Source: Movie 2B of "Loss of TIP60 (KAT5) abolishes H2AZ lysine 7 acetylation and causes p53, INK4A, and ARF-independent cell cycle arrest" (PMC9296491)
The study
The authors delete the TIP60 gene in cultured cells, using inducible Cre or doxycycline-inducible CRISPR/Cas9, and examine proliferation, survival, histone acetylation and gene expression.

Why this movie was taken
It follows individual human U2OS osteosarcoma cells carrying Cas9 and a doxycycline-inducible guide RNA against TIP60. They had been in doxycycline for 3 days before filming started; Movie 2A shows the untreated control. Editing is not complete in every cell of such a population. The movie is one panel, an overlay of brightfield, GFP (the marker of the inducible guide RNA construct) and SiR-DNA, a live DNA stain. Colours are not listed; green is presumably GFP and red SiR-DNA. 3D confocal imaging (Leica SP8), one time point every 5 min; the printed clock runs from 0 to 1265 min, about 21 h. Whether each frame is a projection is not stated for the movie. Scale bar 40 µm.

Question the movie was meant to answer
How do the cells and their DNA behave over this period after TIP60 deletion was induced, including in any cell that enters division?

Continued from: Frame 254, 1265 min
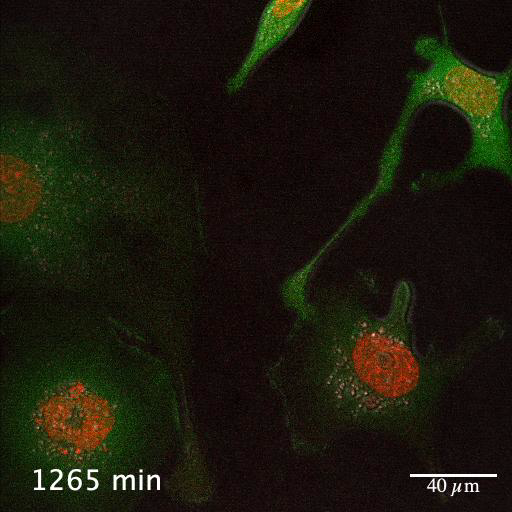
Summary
These U2OS cells keep adhesion, motility and viability for 21 h, but the only filmed mitosis produces no daughters. TIP60 normally acetylates histones, supports transcription and DNA repair, and acetylates Aurora B at kinetochores (PMC10661750). Until about 780 min every visible nucleus stays in interphase. Cells repeatedly switch fronts, probably as Rac-driven actin assembly competes with myosin contraction, and often withdraw after nearing neighbours.

The large left cell already carries small DNA bodies at 0 min. It withdraws its lamellae from about 780 min, is in probable late prophase at 810 min and has condensed chromosomes in a probable prometaphase at 815 min. Its chromosomes form a ring by 835 min, then a rosette that slowly tightens, so the spindle checkpoint probably holds it for about 4.5 hours. The rosette contracts abruptly at 1075 min, reopens as a larger ring, and the cell re-spreads from 1090 min as its chromatin loosens. It ends at 1265 min undivided, with one ring-like chromatin mass, most consistent with mitotic slippage. Other visible cells neither divide nor visibly die.

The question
The movie answers partly. Cells remain attached and motile without visible apoptosis, and most stay in interphase. One cell enters mitosis (815 min), stays rounded with unseparated chromosomes (through 1085 min), re-spreads without a furrow and remains single at 1265 min. In the untreated control (Movie 2A), filmed with the same dye and interval, all nine mitoses that can be followed reach anaphase within 20–50 min and divide. Prolonged mitosis without division is therefore clear. Slippage is the best explanation, because a brief or off-plane anaphase followed by failed cytokinesis cannot be fully excluded.

Nuclei are also abnormally large: about 540 µm² in both large cells at the start and over 650 µm² in the bilobed far-left nucleus, against a control median near 280 µm². The lower right nucleus grows by about a third in 12 h without dividing. Extra DNA or flattening could explain this.

The control makes dye or light an unlikely sole cause. TIP60 loss is the likely but unproven cause: one cell entered mitosis, its editing status is unknown, and its DNA bodies and large nucleus predate filming.

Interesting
1. The undivided cell keeps a ring of chromatin for nearly three hours after re-spreading, and the ring grows larger than its pre-mitotic nucleus. Chromosomes may have surrounded one spindle pole; donut nuclei follow failed centrosome separation elsewhere (PMC8307450). I am confident of the ring but not of a monopolar origin; granules blur its edge and a nucleolus could darken the centre. Tubulin, centrosome and lamin markers in 3D would test this, and the contraction at 1075 min.

2. The same cell's small DNA bodies move only about half as far as its nucleus (735–760 min), staying among granules, and DNA pieces lie at the final ring's rim. They could be micronuclei or DNA in lysosomes; whether they are the same bodies is unknown. Lamin, cGAS, LAMP1 and centromere labels would distinguish these.

3. The slender cell's tip recoils 15–30 µm at the far-left cell's edge (505–615 min), then stays anchored there for long periods, with abrupt releases of 15–20 µm at 1150–1155 and by 1255 min. Contact inhibition is likely early; the late releases look more like failing adhesions. Rac/RhoA sensors, Eph blockade and uninduced controls would test it.

